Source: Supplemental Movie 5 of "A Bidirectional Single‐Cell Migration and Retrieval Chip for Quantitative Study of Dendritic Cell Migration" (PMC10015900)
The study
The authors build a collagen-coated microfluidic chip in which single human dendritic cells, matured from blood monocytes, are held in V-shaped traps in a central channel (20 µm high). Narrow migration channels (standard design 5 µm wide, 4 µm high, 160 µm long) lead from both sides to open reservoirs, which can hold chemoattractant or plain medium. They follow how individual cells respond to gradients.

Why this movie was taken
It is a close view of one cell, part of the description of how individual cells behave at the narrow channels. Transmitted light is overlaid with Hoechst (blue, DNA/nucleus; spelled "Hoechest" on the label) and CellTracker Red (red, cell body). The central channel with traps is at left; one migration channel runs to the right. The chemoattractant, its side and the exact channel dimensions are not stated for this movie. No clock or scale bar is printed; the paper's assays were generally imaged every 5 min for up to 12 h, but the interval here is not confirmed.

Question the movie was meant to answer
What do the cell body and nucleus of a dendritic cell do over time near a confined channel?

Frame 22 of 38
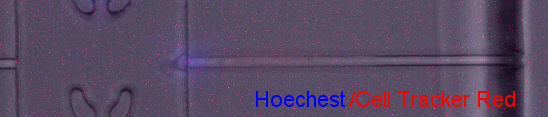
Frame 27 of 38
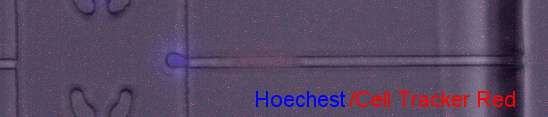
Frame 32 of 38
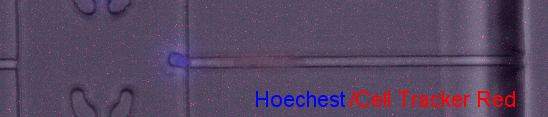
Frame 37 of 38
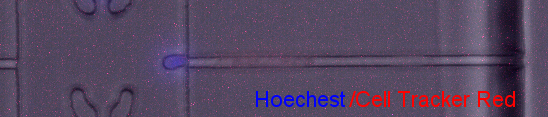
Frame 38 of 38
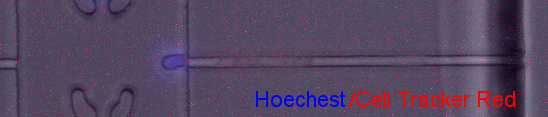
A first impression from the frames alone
The dendritic cell separates its nucleus from most of its labelled cytoplasm, perhaps dividing into a nucleated part and an anucleate fragment. Seen: the nucleus leaves the channel at frames 23-24, the channel just inside the mouth clears and its walls sharpen, and the CellTracker-rich plug stays about 15-54 µm deep (assuming a 160 µm channel) for the rest of the movie. In the earlier exit, nucleus and cytoplasm stayed in one continuous filled column. Known: dendritic cells with faulty retraction can break into motile pieces (PMC7265309), cited in the notes. Inference: opposing contraction at the mouth drew out or cut the link. A tether below the resolution of this overlay would look the same.

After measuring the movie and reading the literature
Stretched dendritic cell stalls with nucleus and cytoplasm apart
One dendritic cell straining into a narrow channel ends with its nucleus outside and most of its dyed cytoplasm stuck inside; the authors say cells like this died, and whether the parts are truly cut from each other cannot be seen.

This concerns one cell and one event. The decisive tests, a viability dye, a membrane label and dye exchange, do not exist for this movie, so neither death nor severing is shown directly.

A mature human dendritic cell repeatedly pushes into a narrow channel. Its nucleus enters, slips back, enters again, and at frames 23-24 leaves for good. In that same frame the walls just inside the mouth sharpen from 23 to 35 contrast units, against 20-28 whenever that stretch was filled, including the earlier exit. From left to right there is then a nuclear bulb, about 10 µm of clearer channel, a short intermediate stretch, and a dark, dyed plug about 35 µm long. Focus, drift and splicing do not explain it.

Clear does not mean empty. The gap regains only 0.66-0.79 of its own empty contrast, and its residual red, about 2 units against 9.6 in the plug, is no larger than out-of-focus glow. A thin link is quite possible.

Afterwards the plug stays put and darkens, and the nuclear spot shrinks from about 364 to 209-221 px while its summed signal holds. Around frame 35 bulb and plug both enlarge. This suits a cell body that condenses and then loses membrane integrity. The paper says of this movie that some such cells 'even died after extensive stretching', and warns of strong phototoxicity, so stretch and light cannot be told apart.

One result goes against simple whole-cell death at frame 24. Ahead of the plug, an undyed stretch with faded walls persists and shifts from 324-375 px (frame 26) to 389-426 px (frame 38); bare channel varies by only 0.026 while this stretch falls to about 0.6 of empty. It may be a thin front of the same cell, perhaps detached, or something unrelated. Similar isolated stretches appeared at frames 6 and 16, when the cell was active. It carries no extra red.

The paper's Fig. 2, its Fig. S5 page and the full supplement text do not describe the layout. The nearest independent result is fragmentation followed by death in Dock8-deficient dendritic cells (PMC12307229); cells with disturbed retraction break into motile pieces, while straight channels spare them (PMC7265309). In the five other movies I found no repeat by eye; two followed cells with a bulb at the mouth went on whole.

My verdict: the picture is as the first reader described. Failure and death of the cell body is the likeliest account (about 0.65) and the authors report it. Division into a viable fragment is possible (about 0.2) but would concern the thin front, not the dyed plug.

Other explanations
(a) Viable anucleate fragment formed: about 0.2. For: dye mostly inside; the moving undyed stretch beyond the plug could be a thin front piece. Against: the dyed plug itself, which is the fragment the first reader named, does not move and condenses; the moving stretch has no more red than neighbouring bare channel (1.32 against 1.01).
(b) Living, stalled cell joined by a thin link: about 0.15. For: gap contrast only 0.66-0.79 of empty, intermediate stretch, residual red, near-synchronous step, continued distal change. Against: static plug, compact nucleus, authors' statement.
(c) Link broke first and both parts then died: within the death reading, about 0.15. The gap appears in 1 frame, condensation takes 5-10; a dying cell contracting would give the same order.
(d) The moving faded stretch is something else (debris, an unlabelled protrusion from the reservoir): cannot be excluded; no cell is visible at the right exit in the sampled frames. Isolated faded stretches ahead of the front also occurred earlier, at frames 6 (376-438) and 16 (383-448), when the cell was active, so they may be thin sheets of the same cell.
(e) Imaging artefact: under 0.03 for the main layout.
(f) Light damage and stretch cannot be separated: the Methods warn of strong phototoxicity.

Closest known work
PMC10015900 (source, opened): same movie; death after stretching stated. Left over: the layout and its time course.
Nearest independent paper: PMC12307229 (opened, passages): Dock8-/- dendritic cells fragment at a high rate, 'which often resulted in cell death'; leading-edge fragments often motile and chemotactic. Same kind: loss of coherence plus death. Differs: mutant cells, collagen or pillar mazes. Left as new, if severing were shown: an unmodified human cell at one straight channel mouth.
PMC7265309 (opened, passages): nocodazole-treated or Lfc-/- dendritic cells rupture into motile pieces when competing protrusions enter several channels (over 25% of Lfc-/- cells); in linear channels microtubule loss did not affect coherence. It does not predict this case.
PMC4796365 (opened, passages; search for 'died' and 'death' gave nothing on point): nuclear squeezing through constrictions, context only.
PMC6474329 and PMC10427377: not opened, abstracts only.

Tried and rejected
Red along the gap as a continuity test: not decisive, glow and fixed speckle as large as the signal. Averaged gap cross-section: walls -19/-25 against -19/-23 at x 330-345, but that reference stretch was itself partly faded in frames 26-30, and the same pixels when empty gave -29/-37; so my first reading, 'looks like empty channel', is withdrawn. Death of the whole cell dated to frames 23-27: withdrawn because of the moving front stretch. Step at frame 35 as proof of connection: one event, shared medium, suggestive only. Bulbs in Movies 1 and 2 as repeats: 0 of 2.

